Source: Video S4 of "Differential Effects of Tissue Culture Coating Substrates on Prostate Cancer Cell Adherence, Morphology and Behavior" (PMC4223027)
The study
The authors grow LNCaP cells, a human prostate adenocarcinoma line from a lymph node metastasis that normally holds weakly to culture plastic, on uncoated surfaces or on surfaces coated with poly-L-lysine, poly-L-ornithine, fibronectin, collagen type IV or laminin, and compare how the cells behave.

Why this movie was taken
It is one of six time-lapse movies, one per surface; this one is the fibronectin coating. Cells were seeded at 15,800 cells per square cm in a coated 6-well plate and filmed with a Zeiss Axio Observer light microscope, 20x objective. It is a single grey-scale transmitted-light view; no fluorescent marker is described. The printed clock (h:min:s) runs from 0 to about 96 h. The methods give one image every 15 min, but 193 frames over 96 h means about 30 min between frames in this file. Scale bar 50 µm.

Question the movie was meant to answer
How do the shape, attachment, movement and grouping of LNCaP cells on fibronectin change, if at all, over four days?

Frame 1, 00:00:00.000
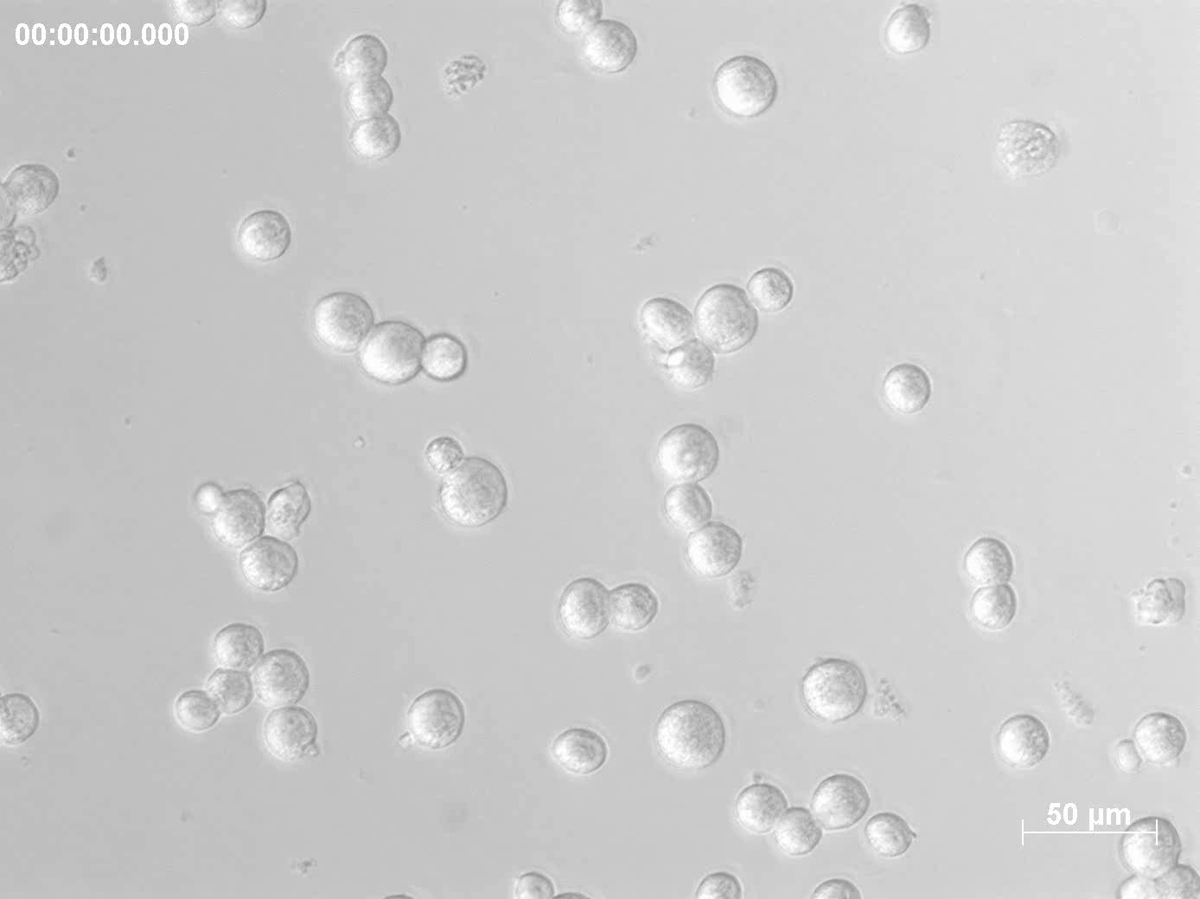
LNCaP cells are weakly adherent prostate carcinoma cells, and here they have just been offered fibronectin, a matrix protein whose RGD site is bound by integrins such as α5β1 and αv-containing pairs. In adherent cells generally, bound integrins cluster, recruit talin and vinculin, and link to actin. Actin polymerisation then pushes the membrane outward while myosin tension flattens the cell. Cadherins compete with this by holding neighbours together; LNCaP cells are known to express E-cadherin. The movie probes the balance between gripping the matrix, moving over it and clustering, with division and death also shaping the population over four days.

At time zero the cells have settled but not spread. Nearly all are smooth spheres about 15–25 µm across, with no lamellipodia or long processes, as expected when cortical tension dominates just after detachment and seeding. Whether integrins have already engaged cannot be judged from one frame. Many cells sit in pairs or short chains with narrow contacts, probably from incomplete dissociation or chance meeting, though some doublets could be recent daughters. A few cells carry small surface protrusions, possibly blebs. The shrunken, granular bodies among them are probably dead cells and fragments carried over from harvesting. Much bare fibronectin remains available for spreading.

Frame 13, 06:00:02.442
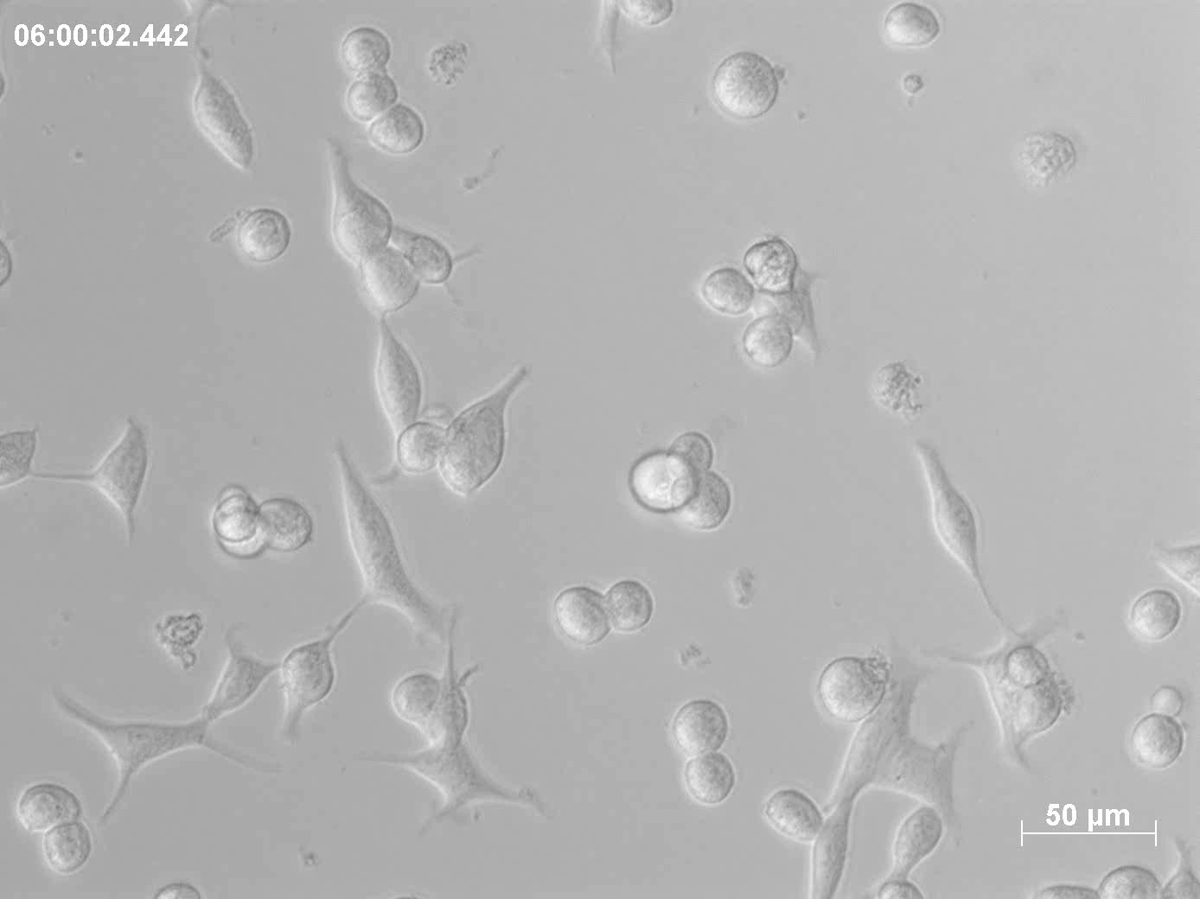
Part of the population has gripped the fibronectin and turned adhesion into spreading and movement. The first cells flatten within an hour, fast enough to suggest integrins already on the surface rather than newly made ones. Early spreading does not guarantee a lasting grip: one cell in the upper-central cluster is flat by 1 h and throws out long, thin processes by 1.5 h, then collapses by 2.5 h. A granular, refractile body takes its place in the cluster and is still there at 6 h, so it probably died. Others polarise into spindle or star shapes, probably through Rac-driven actin protrusion and myosin-driven tail tension. Adhesion stays reversible in living cells too: the large cell with a small partner became bipolar by 2 h and stretched further, but by 6 h it has pulled in one end. Motile cells also crawl into and under rounded neighbours, carrying some along and rearranging the groups.

Many cells remain spherical, including one doublet that hardly moves, so responsiveness varies, perhaps with integrin level, recovery from harvesting or cell cycle. Between 1 and 1.5 h, two isolated large spheres are each replaced by a pair of smaller ones, most likely by division, so some initial roundness was probably mitotic. One lone round cell is already covered in blebs at 0.5 h and is a granular remnant by 3.5 h, so it probably died.

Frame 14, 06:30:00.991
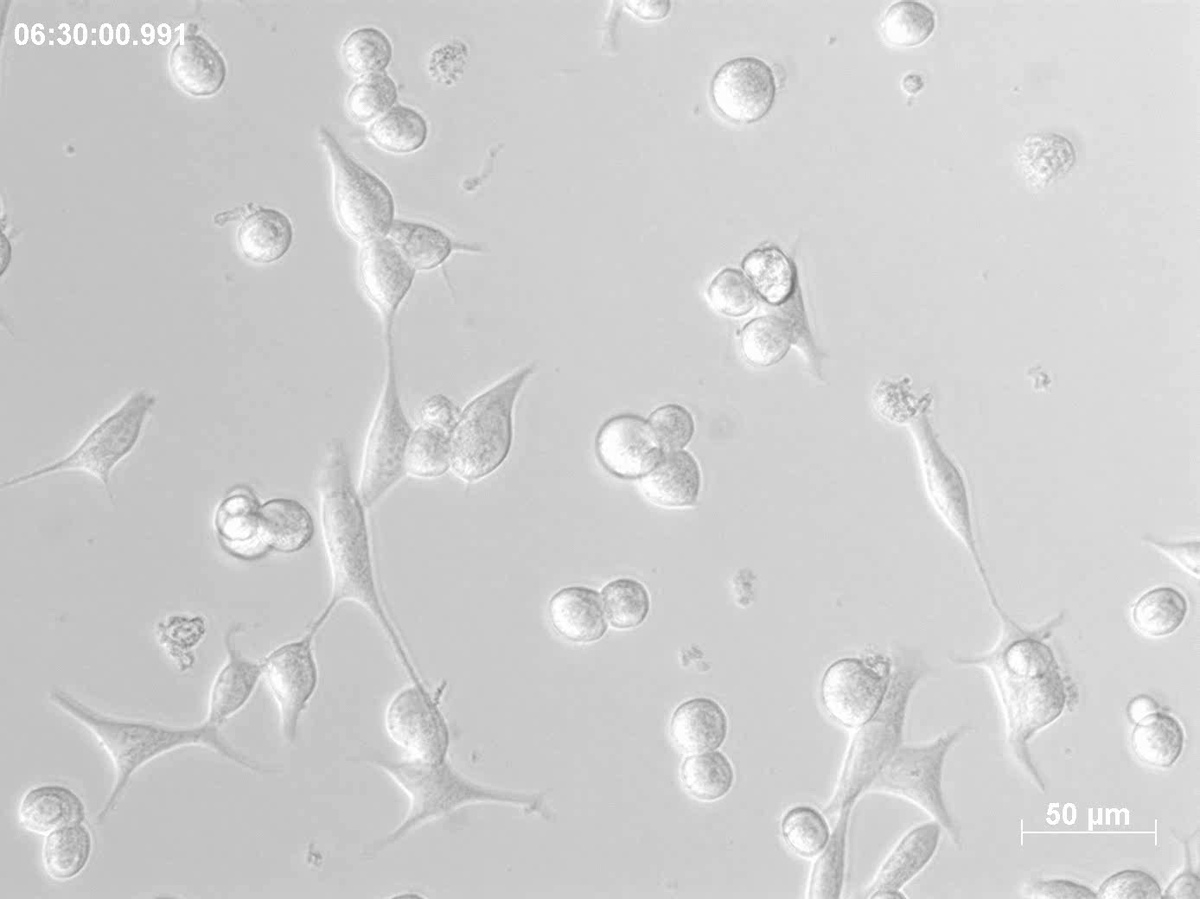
The spread cells are now crawling, and the rate-limiting step looks to be release of the rear. The large central spindle cell has pushed a broad, thin front away from its partners, while its wide opposite end has narrowed into a long tail reaching the rounded cell below. Front adhesions are probably holding while myosin pulls the body forward; the tail may be anchored to fibronectin, to the neighbour, or to both. Other cells likewise advance while keeping thin links, so cell contacts can stretch rather than break at once. By contrast, the upper-left spindle has shifted roughly 20 µm and shortened into an oval, probably because its rear let go and recoiled.

Recruitment also continues: a teardrop cell near the lower edge lengthens, and one member of the central trio develops a pointed, flattened margin as the trio shifts. Several doublets remain spherical, so the uneven response persists.

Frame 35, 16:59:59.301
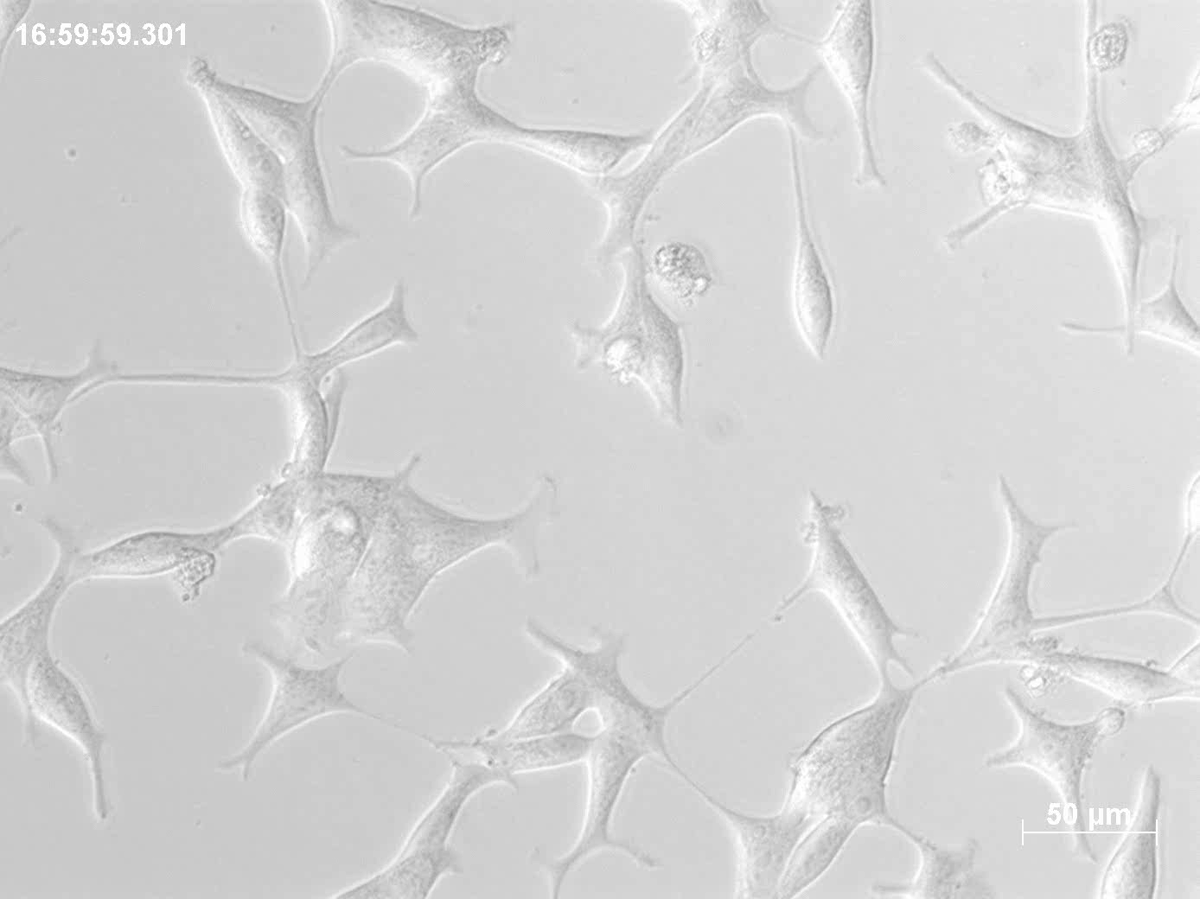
Nearly all the remaining living cells have now gripped the fibronectin, so the earlier uneven response was mostly a difference in timing, not a lasting inability to spread. The upper-left trio shows that adhesion is still reversible: its cells round up by 8 h, then flatten again by 10 h. Cells perched on neighbours seem to lag. The rounded cluster left of centre is still piled up at 15 h, yet two hours later it has become a broad, thin sheet, probably because its cells reached free matrix and integrin-driven protrusion overcame cortical tension.

The central group shows how much tension a tether can carry. It climbs while one member stays anchored below by a long tail, but between 13 and 13.5 h its upper tip lets go and its two visible cells round up. Within the next hour they are drawn about 90 µm down toward their anchor and dock on the left cluster, so they become part of the later sheet. Probably front adhesions failed and myosin shortened the tether.

The population now forms an open network, not compact islands: traction spreads cells apart while their contacts, perhaps cadherin-based, draw out into thin bridges. Between 6.5 and 7 h a 24 µm sphere is replaced by a smaller sphere joined to a spindle, most likely a division. One granular sphere never spreads and is probably dead or dying.

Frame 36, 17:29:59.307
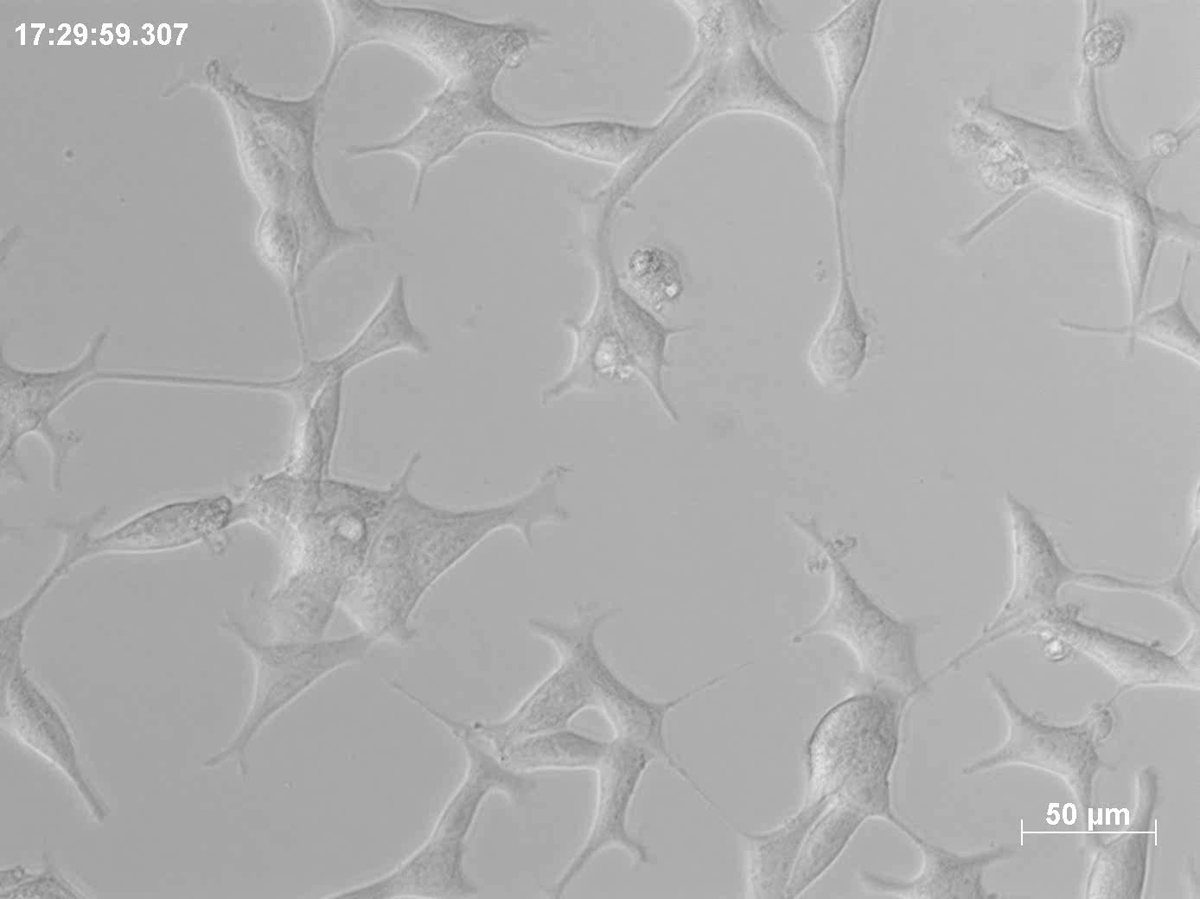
The network is being remodelled contact by contact, showing that its thin bridges are temporary. The thread between the lower star-shaped group and the spindle cell to its right no longer spans the gap: each side keeps only a shortened process, so it probably snapped or detached under opposing traction. The small star cell below the broad sheet has likewise lost its thread to that group, but its arm now reaches the sheet. Elsewhere the upper-left pair closes the slit between its cells, so contacts form as well as fail.

Adhesion is also being released locally. The large cell beneath the spindle has pulled its angular upper margin into a smooth dome, probably as cortical tension overtook weakening adhesions; early mitotic rounding is possible, but no division is visible. The slender cell right of centre moves its body nearly 20 µm, becoming a teardrop with a blunt, ruffled end and a long tail toward its upper neighbours, consistent with slow rear release.

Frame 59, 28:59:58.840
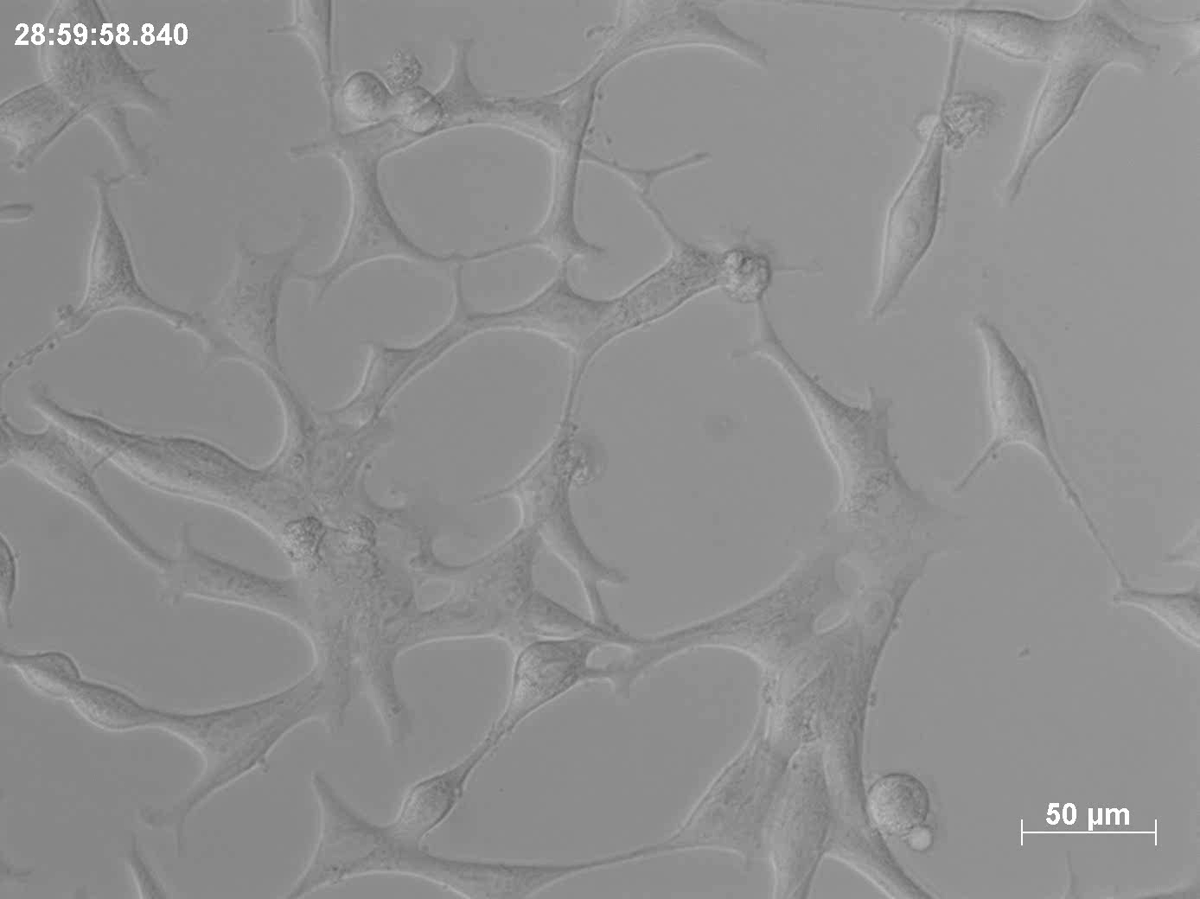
The network is changing from scattered threads into thick strands that join crowded hubs, showing that cell contacts can now guide movement as well as fail. By 19.5 h the lower star-shaped group has a new thread to the domed cell, across the gap where an earlier one was lost. This bridge persists and thickens from 21.5 to 23 h, and by 25 h cell bodies occupy it. Probably adhesion and myosin tension along the contact drew them together, although chance crawling could contribute.

The domed cell stays rounded until about 25 h, then flattens into the lower-right hub with no visible division. Mitotic rounding, raised earlier, now looks unlikely; temporarily weakened adhesion fits better.

The left sheet has become a second hub with radiating cells, while bare fibronectin remains, so clustering is not forced by lack of space. Contacts are tried before they hold: the central spindle touches the right-hand column at 22 h and recoils within 30 min, reaches it again by 25 h, and by 26 h its body has moved onto the column and joined it.

Cells are also dividing. On a left-hub arm a smooth 25 µm sphere at 27.5 h becomes two smaller spheres at 28 h that flatten by 28.5 h. The two spheres on the upper strand at 29 h replace a single domed cell seen half an hour before, so they too are probably daughters.

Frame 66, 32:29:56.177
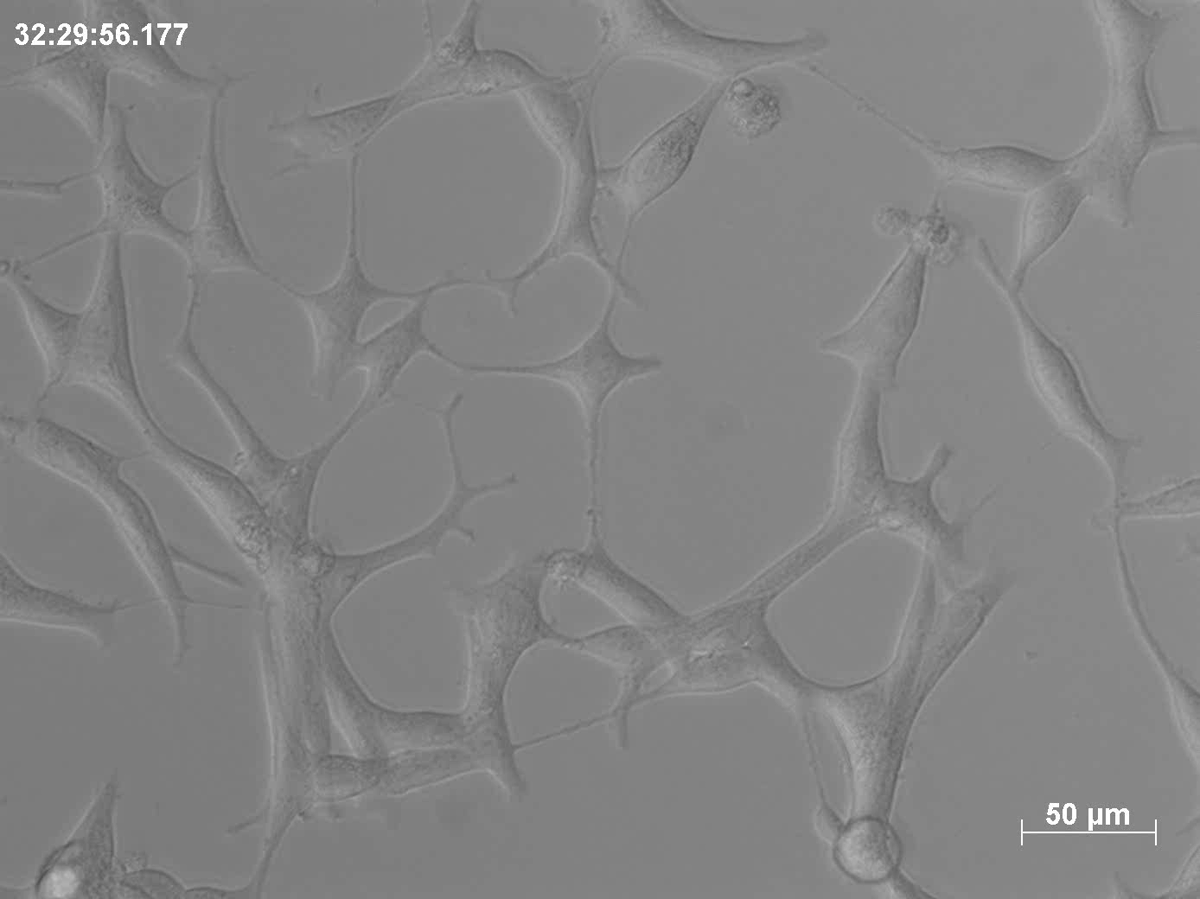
The hubs prove as temporary as the threads: their cells are pulling apart into narrow cords rather than compacting into stable islands. In the left hub, small gaps open along the right margin by 29.5 h, then widen and merge until cords frame one large opening; the right hub's slit enlarges likewise. Probably cells crawl outward while myosin tension narrows the remaining contacts, faster than protrusion can refill the gaps.

One link shows the force it carried. The central cell crawls upward about 60 µm, carrying its granular, probably dead passenger and drawing out a thread to the right-hand column. The thread is lost between 31 and 31.5 h, and the column's upper cell immediately shortens into a star, suggesting recoil. By 32.5 h it has reached a different spindle.

The two spheres on the upper strand have flattened into two cells by 29.5 h, as expected of daughters. The sphere beside the lower-right hub is replaced by two rounded bodies at 29.5 h that flatten by 30 h, so it probably divided as well. Another cell rounds at the base of the right hub after 32 h; entry into mitosis is possible.

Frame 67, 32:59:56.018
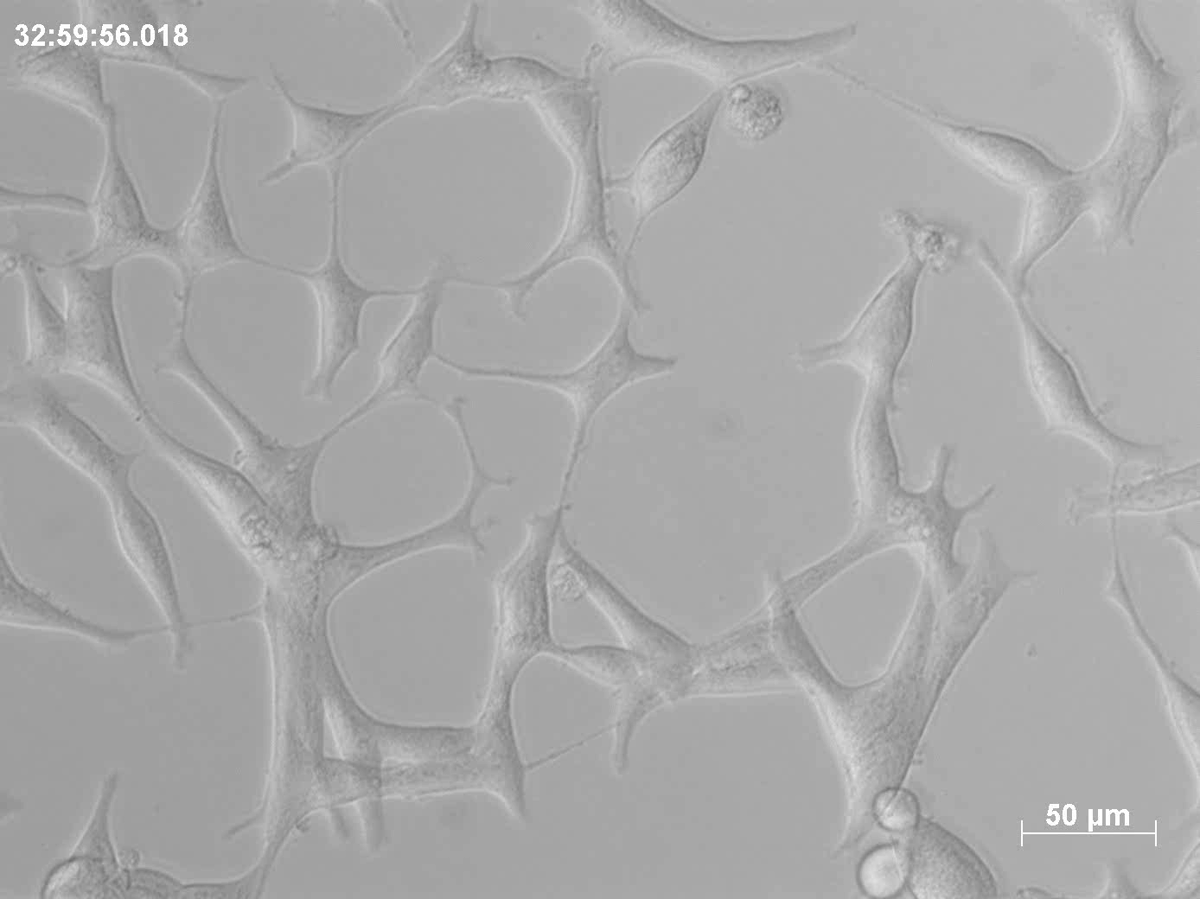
The network is holding its overall layout while individual cells exchange partners and, at the base of the right hub, probably divide. The cell that rounded there, about 25 µm across, is replaced by two smooth spheres of roughly 17–20 µm. This supports mitotic entry followed by division, because a round mitotic cell loosens its matrix grip and splits into smaller daughters. A large domed cell now lies against them, however, so big blebs or a rounded neighbour remain possible until the spheres flatten.

The hub just above closes its side slit, probably as protruding margins refill it, so its opening is partly reversible. Left of the middle hub, a blunt-topped cell extends a point to the star cell's hanging thread, suggesting that existing links can serve as contact targets. Meanwhile, the pair forming a small ring left of that star loses its lower contact but keeps the upper bridge: adhesion can fail at one site between two cells while another holds.

